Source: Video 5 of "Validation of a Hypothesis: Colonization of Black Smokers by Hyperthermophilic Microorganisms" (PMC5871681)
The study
The authors mix living hyperthermophilic Archaea with finely ground mineral solids (lava, or material from a real deep-sea black smoker chimney) and use high-temperature light microscopy and electron microscopy to study how the cells behave around these solids.

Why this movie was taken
It is one of a set of live recordings of cells and particles. The cells are Pyrococcus furiosus (probably wild-type strain Vc1; the caption does not name the strain), mixed with autoclaved black smoker fines and filmed at 95 °C in a sealed glass capillary with an inner height of 100 µm, focused near its bottom. It is a single-panel, unstained, greyscale light microscopy view (phase contrast is used elsewhere in the paper), at 400-fold magnification with a further two-fold enlargement, cropped from the full screen. Particles studied were about 3 to 20 µm across. Nothing is labelled in the frames. No clock, frame interval or scale bar is given; recordings lasted at most 3.5 min.

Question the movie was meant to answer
How do the cells move and behave over time in relation to a mineral particle and to one another?

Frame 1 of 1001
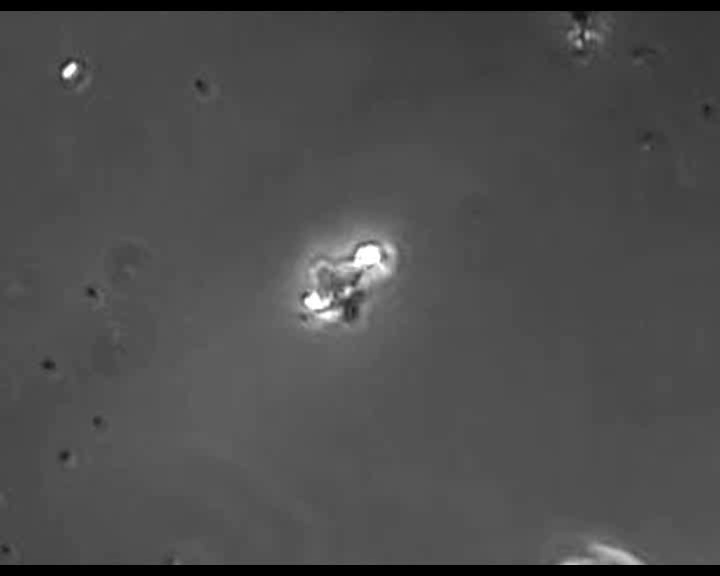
*Pyrococcus furiosus* is a roughly micrometre-sized coccoid archaeon that grows best near 100 °C, so at 95 °C these cells should be metabolically active and able to swim. In earlier work, each cell carries a tuft of archaella, rotary filaments powered by ATP hydrolysis. The same filaments also help cells stick to surfaces and to one another, so one organelle serves both swimming and settling. For a vent organism this probably matters: holding onto chimney rock keeps it within hot, nutrient-rich fluid rather than being swept into cold seawater. The experiment asks whether cells approach, bind, leave or even move a mineral grain; because the fines were autoclaved, any directed activity should come from the added archaea.

At the start, most recognisable cells are separate from the central grain: small, compact dark bodies, probably single cells or pairs, lie scattered in the surrounding fluid, with fainter ones out of the focal plane. The grain is irregular and strongly refractile, and a dark, cell-sized body at its lower edge could be an attached cell or just mineral. No dense cell layer is evident, though glare could hide cells. Archaella are too thin to see here, and a single frame cannot separate swimming cells from drifting or attached ones.

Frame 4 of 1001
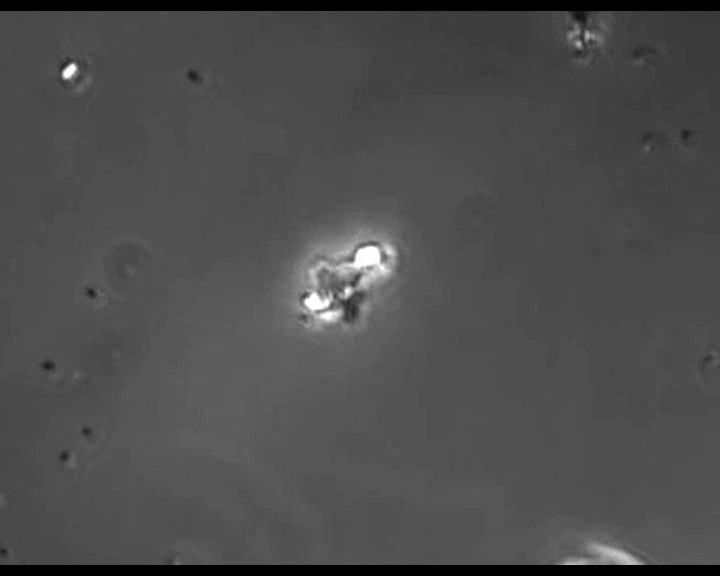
Some *Pyrococcus* cells are now clearly mobile while others hold still, which suggests free and attached cells share this fluid. Two movers take the same diagonal: one far to the grain's right travels about three cell diameters toward an out-of-focus body, and one at lower left advances between one and two diameters toward a motionless neighbour. A shared heading at unequal speeds is what a gentle current would give, if the slower cell lies nearer the glass, where flow is slower. Archaellum-driven swimming that happens to be parallel is possible but needs a coincidence. A third cell, above and left of the grain, shifts about one diameter the other way. That is within what Brownian motion could do to a micrometre-sized cell in thin, 95 °C water, or it could be jiggling on a loose tether.

The still cells probably adhere to the glass, since the focus lies near the capillary floor. No cell reaches or leaves the grain, and the dark body at its lower edge stays fixed, so its identity remains open.

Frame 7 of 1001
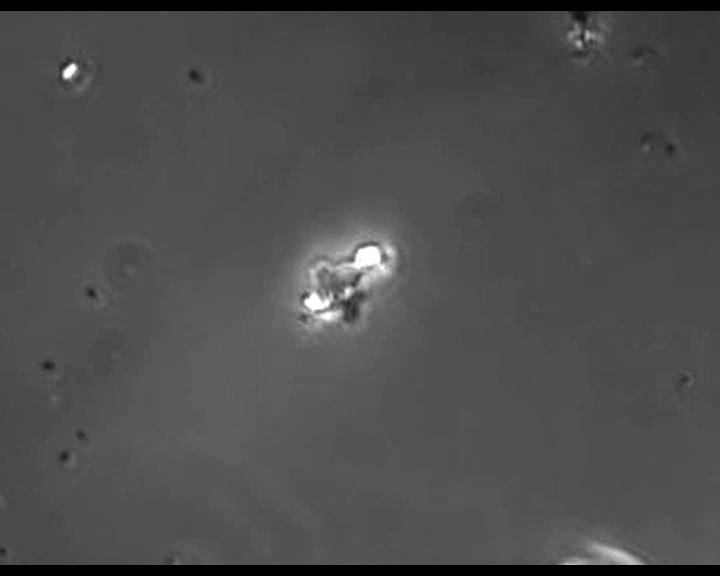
The mobile *Pyrococcus* cells keep the same shared heading, so a gentle current remains the simplest reading. The cell far to the grain's right advances another three to four cell diameters, almost reaching its blurred, stationary neighbour. A second cell, near the right edge, enters and travels faster along a similar diagonal, as does a faint out-of-focus body at lower left. The sharply focused cell there moves the same way more slowly, closer to its motionless neighbour. Archaellar swimming could explain each track alone, but parallel paths at different speeds fit flow that is slower near the glass, carrying free cells past attached ones. Turns or opposing paths would separate the two.

The cell above and left of the grain barely shifts. It may be tethered or jiggling thermally rather than swimming.

The grain and its dark lower-edge body are unchanged, and no cell makes contact with it. The closing pairs are not yet evidence of cell-to-cell adhesion, because neighbours may lie at different depths.

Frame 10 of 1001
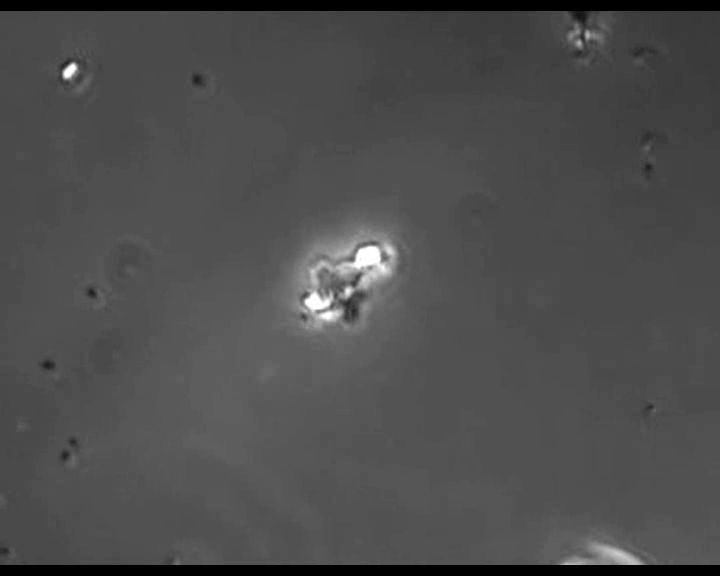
The mobile *Pyrococcus* cells look like bodies carried by a gentle current rather than independent swimmers. Two cells to the grain's right, the sharply focused cell at lower left and probably a faint body nearby all shift along almost parallel diagonals, but by distances from about two to about eight cell diameters. Near a wall, shear would produce this: one direction, with cells closer to the glass moving more slowly. Aligned swimming remains possible but less likely. With no clock, this gives relative speeds only.

The cell that had nearly reached its blurred neighbour slides past without stopping, so that approach did not lead to adhesion. At lower left, the gap to the stationary neighbour narrows, but contact is unproven.

Several cells, like the grain, hold position against this drift, supporting attachment to the glass. The cell above and left of the grain moves only slightly, on a different heading, consistent with tethering or thermal jiggling. A pale out-of-focus body appears below the grain, but its origin is untraceable, so it does not show a cell detaching.

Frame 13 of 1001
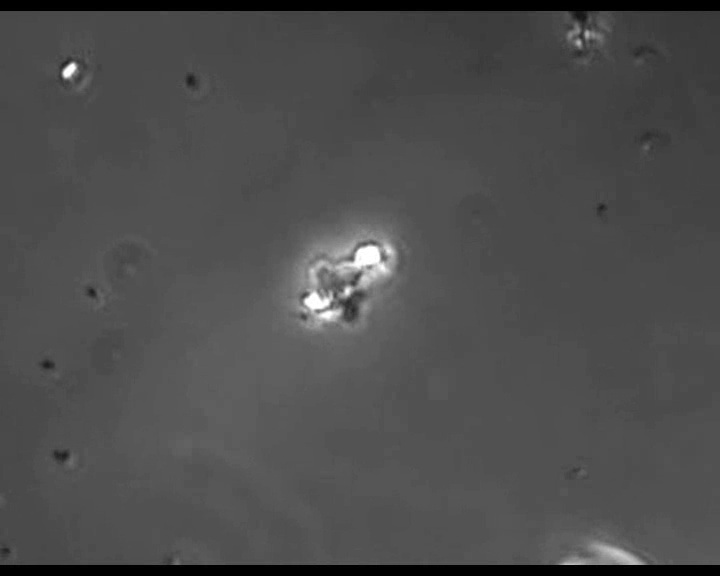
The mobile *Pyrococcus* cells are probably still riding a sheared current, and the evidence is now stronger. To the grain's right, the cell that passed its blurred neighbour travels about six cell diameters and the one lower down about nine, along nearly parallel diagonals. The faint body below the grain covers the same heading faster still before it becomes hard to see. If defocus places it farther above the glass, that gradient fits shear, but aligned swimming is not excluded.

At lower left, the drifting cell reaches its stationary neighbour and the two merge into a two-lobed body. It is already moving round: first above its neighbour, then at its far side, without a clear pause. That looks more like a cell slipping past, perhaps at another depth, than archaellum-mediated adhesion; remaining together against the drift would favour adhesion.

The cell above and left of the grain creeps sideways about one diameter, so a tight tether looks less likely. The grain and its dark lower-edge body stay put, with no visible cell docking or leaving.

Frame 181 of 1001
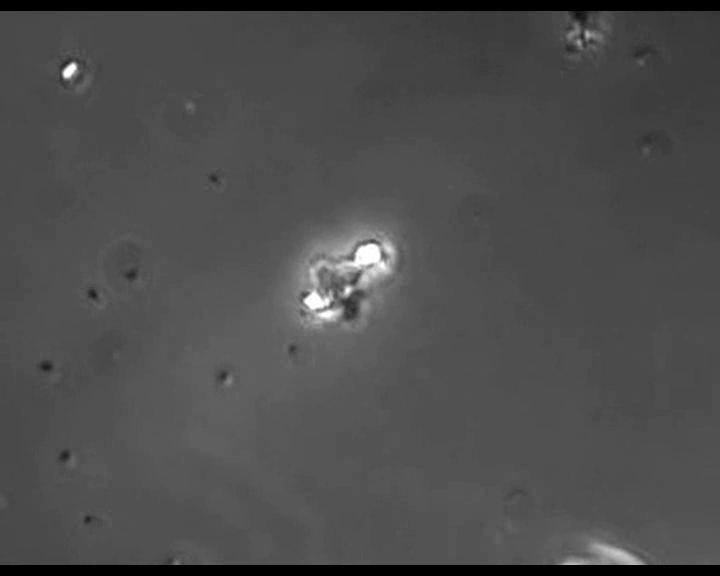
Over this interval more *Pyrococcus* cells settle on the glass, and their arrivals are visible. Drifting cells come to rest left of the grain around frame 59, above-left of it by about frame 90 and below-left of it at about frame 147, and then hold place while neighbours are still swept past. The abrupt stops fit archaella catching the surface, as they do in earlier work, though the filaments cannot be seen. The older cells on the far left also keep their places. Not every halt lasts: one cell lingers a few diameters from the grain's left side from about frame 59 to 93 and then moves off along the drift, and the wanderer above-left also leaves.

The fluid drift is uneven, fast at times and nearly stalled at others, but its main direction is unchanged. The two-lobed pair separates at once, the moving cell continuing on its heading without slowing, so it was a passing rather than adhesion.

Three times a cell reaches the grain's upper-right edge, disappears, and a cell leaves its lower-left side ten to twelve frames later. Cells are therefore probably carried past or under the mineral without binding; the one emerging last fits this better than a detaching cell. The first to emerge is the one that then stops below-left of the grain. The dark lower-edge body remains and is probably mineral.

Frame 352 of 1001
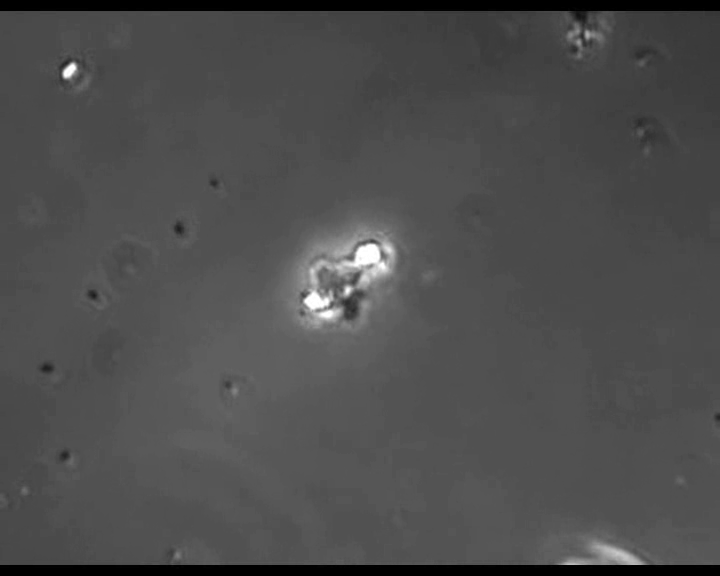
A *Pyrococcus* cell now leaves the glass under its own power. The cell left of the grain, held for about 200 frames, comes loose around frame 257 and travels up and right for roughly ten cell diameters before fading out of focus near frame 275. Over the same frames most traceable pale bodies drift down and left, so it moves against the surrounding fluid. Detachment followed by archaellum-driven swimming is the best explanation; a counter-flow confined to its depth is possible but less likely. Attachment here is thus reversible, which would let a cell sample one surface and then seek another.

Other cells stay. The small cell above-left of the grain and three on the far left keep almost the same places, as firm archaellar adhesion would predict. The body below-left becomes paler and shifts about one diameter, so it is probably more loosely held. The cell that emerged below the grain has simply drifted away.

Late in the interval, with drift slack and mixed in direction, one cell comes into sharp focus and moves steadily for several diameters past the attached cell above-left. It does not head straight for the grain and could be swimming or sinking toward the glass in weak flow. The grain and its dark lower-edge body are unchanged, with no visible docking or accumulation of cells.

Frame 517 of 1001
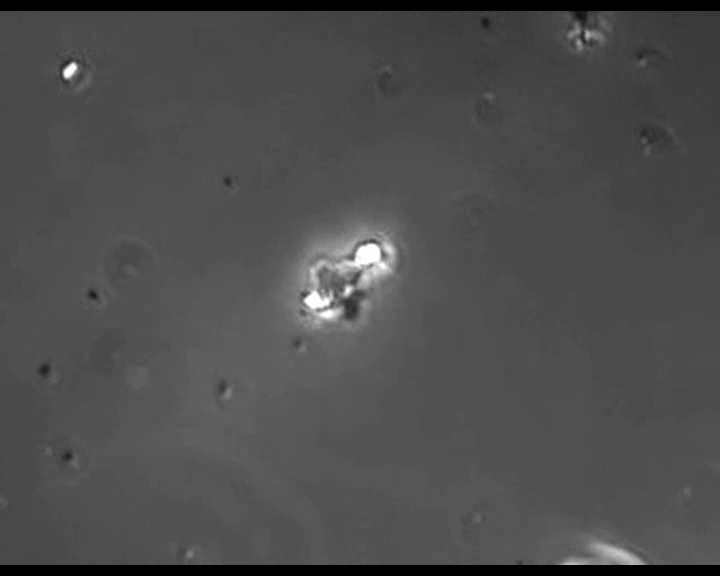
At least one *Pyrococcus* cell is now swimming, very probably on its archaella. It first drifts down and left with other cells, far below and to the right of the grain, then around frame 439 it reverses and climbs toward the mineral. It keeps this up for nearly 80 frames, covering more than 30 cell diameters at about half a diameter per frame, including a bend to the left near the end. Other cells in the same region barely move or go on drifting down-left meanwhile, so neither a current nor Brownian motion explains it. All free cells jump together near frame 468, probably a skipped stretch of recording, so the track is joined across that point by position. The cell ends about three diameters short of the grain's lower-left edge. This is a long, directed approach, but one track cannot tell sensing of the mineral from chance.

Earlier, the sharp cell that passed above-left of the grain continues down its left side at a distance and fades, showing no interest in the mineral.

Three far-left cells keep their places, supporting firm adhesion to the glass. The cells above-left and below-left of the grain, followed continuously, shift by one to two diameters, which suggests looser tethers. The grain itself has gained no visible cells.

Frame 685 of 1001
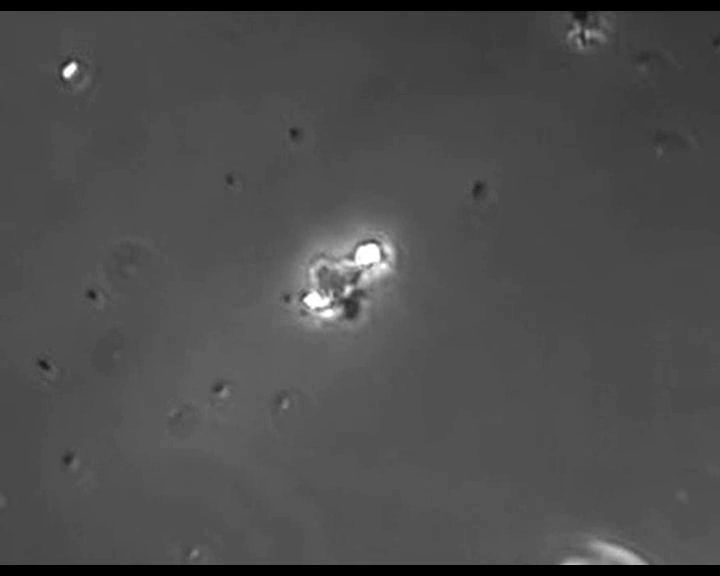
The swimming *Pyrococcus* cell reaches the mineral and stays. It touches the grain's lower-left corner at about frames 521–525, is lost in the glare for a few frames, and a cell then appears at the grain's left edge by frame 535, where it remains, jiggling by less than a diameter. The timing makes this almost certainly the same cell, moving briefly along or under the edge before anchoring. Archaella are the likely anchors, as in earlier work on black smoker material (PMC10665913), but whether they grip the grain or the adjoining glass cannot be seen.

The hold is soon tested. A second cell, carried fast on the current, sweeps over the docked cell near frame 543 without dislodging it, then stops below the grain around frame 561. It becomes the paler cell there, wandering within a couple of diameters, as a loose tether or weak hold would allow.

The current surges around frames 571–581 and then stalls. Two dark cells it brings in, above and to the right of the grain, wander slowly and in step with each other, so still fluid, not settlement, explains their slowness. One far-left cell pivots by about half a diameter as the drift stops; the other two there, and those above-left and below-left, hold. The grain does not move.

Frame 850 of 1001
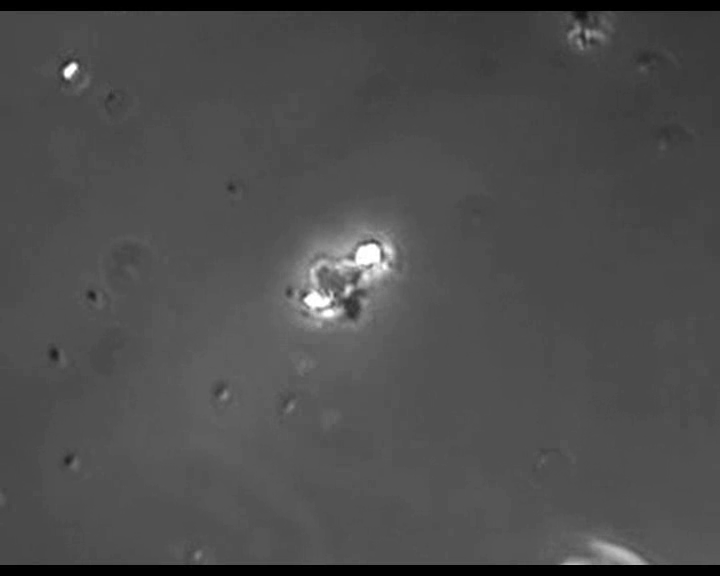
The current reverses, and this gives a clean test of which *Pyrococcus* cells are attached. From about frame 721 the two dark cells above and right of the grain are swept off together toward the upper right, opposite to the earlier drift, so they had never settled. The cell beside the grain is nudged by only about half a diameter in the same direction and holds, as do those below-left, below and above-left of the grain. Staying put in both directions of flow is strong evidence of tethering, to grain or glass. One far-left cell shifts about two diameters around frames 700–730 toward the upper right and then holds at its new place, which suggests that part of its anchorage gave way or re-formed.

Another cell rides the reversed current from the lower left, rounds the grain's lower edge near frame 820 and reaches its right side. It then turns back as a pale body nearby also turns back, so the flow rather than the cell probably changed direction. It comes to rest against the grain's upper-right edge near frame 843 and is still visible there some ten frames later, growing indistinct in the glare. It may be docked, or held there briefly. The pale body slides down and left past the grain, and a cell far upper-left moves mostly downward, consistent with the returned drift. The grain does not move.

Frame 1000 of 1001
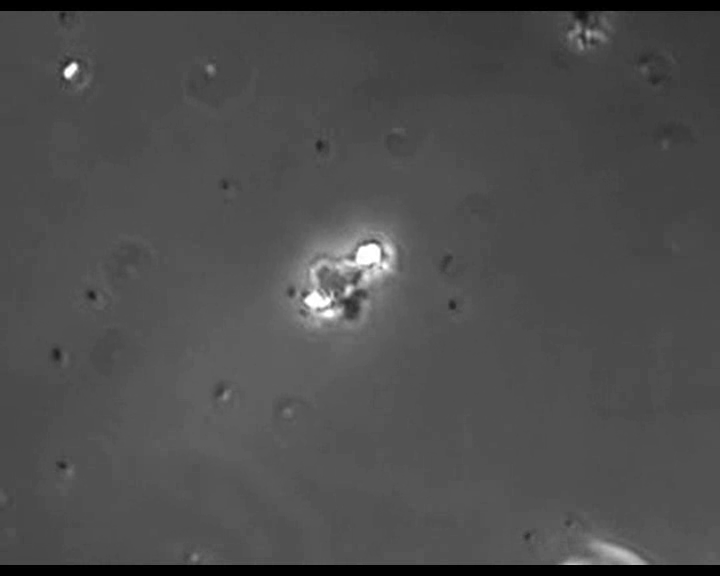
The free *Pyrococcus* cells are carried by a renewed down-left current, with attached cells holding against it. Around frame 897 a cell emerges from the grain's lower-left side and drifts away. It could be the one lost in the glare at the upper-right edge, or another that passed beneath, so that docking remains unproven. A cell also hovers within a few diameters of the attached cell below-left while the flow is slack, from about frame 881, and is swept off after frame 913, so closeness alone did not lead to adhesion.

At the end, at least four newly visible bodies, around and to the right of the grain, slide down and left together at unequal speeds, as shear predicts; aligned swimming is possible, but none turns toward the mineral. One elongated mover, perhaps a pair or dividing cell, travels as a unit and blurs, suggesting it changes depth.

The cell beside the grain's lower-left edge keeps its place through this current too, strengthening the case for tethering to grain or glass. Two far-left cells and the one below-left also stay put, while a third far-left cell and the one above-left shift by up to a diameter, fitting looser tethers. By the end, the grain has not moved or gained a visible layer of cells, so attachment here appears sparse, although glare may hide some cells.

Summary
*Pyrococcus furiosus* cells in this movie exchange between drifting, swimming and being held, probably by the archaella that in earlier work serve both swimming and adhesion. From the start, free cells ride a gentle, uneven current past the grain while others hold to the glass; new cells are seen to settle around frames 59, 90 and 147. Around frame 257 one held cell comes loose and swims against the drift. From about frame 439 another turns out of the current, swims more than 30 cell diameters, touches the grain's lower-left corner at about frames 521–525 and is anchored at its left edge by frame 535. It remains there to the end, although a passing cell sweeps over it near frame 543, the current reverses around frames 721–830 and the first drift returns. Free cells change direction with the flow; held cells move by no more than about two diameters. The mineral neither moves nor gains a visible cell layer. No clock is given, so absolute rates are unknown.

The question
The movie gives one clear answer and several negatives. One cell swims to the mineral, makes contact, and stays beside it for the remaining 460 or so frames; a few frames of its track along the edge are hidden by glare, and its anchor could be grain or adjoining glass. Most other cells are carried past or under the grain: three times before frame 181, one disappears at its upper-right edge and one leaves its lower-left side ten to twelve frames later. Another rests against the upper-right edge after frame 843, but lasting docking is unproven. Apart from the swimmer, no cell clearly swims to the grain. Between cells, the pairing at frame 13 was a passing, and a cell hovering beside an attached one around frames 881–913 was swept off, so no cell-to-cell adhesion is established.

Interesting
1. The docked cell first touches the lower-left corner and only some ten frames later is anchored at the left edge. It may have moved along the surface before gripping, or been pushed round by flow. I am fairly sure of the contact and the hold, not of the movement between. Filming with the edge in focus, and displacing the grain with optical tweezers, would show the path and whether the cell follows the grain.

2. The swimmer turned out of the drift far from the grain and ended on it. It could have sensed the mineral or met it by chance. I am confident that it swam, but not of any sensing. Tracking many cells alongside inert beads, with and without grains, would separate these.

3. One far-left cell held through the early drift, pivoted when the current stalled near frame 585, shifted about two diameters around frames 700–730 as the flow was turning, and then stayed at its new place even when the first drift returned. Some anchoring filaments may have let go and others taken hold, rather than the tether simply swinging. I am moderately sure. Controlled flow reversal with archaella-deficient and killed cells would test this.

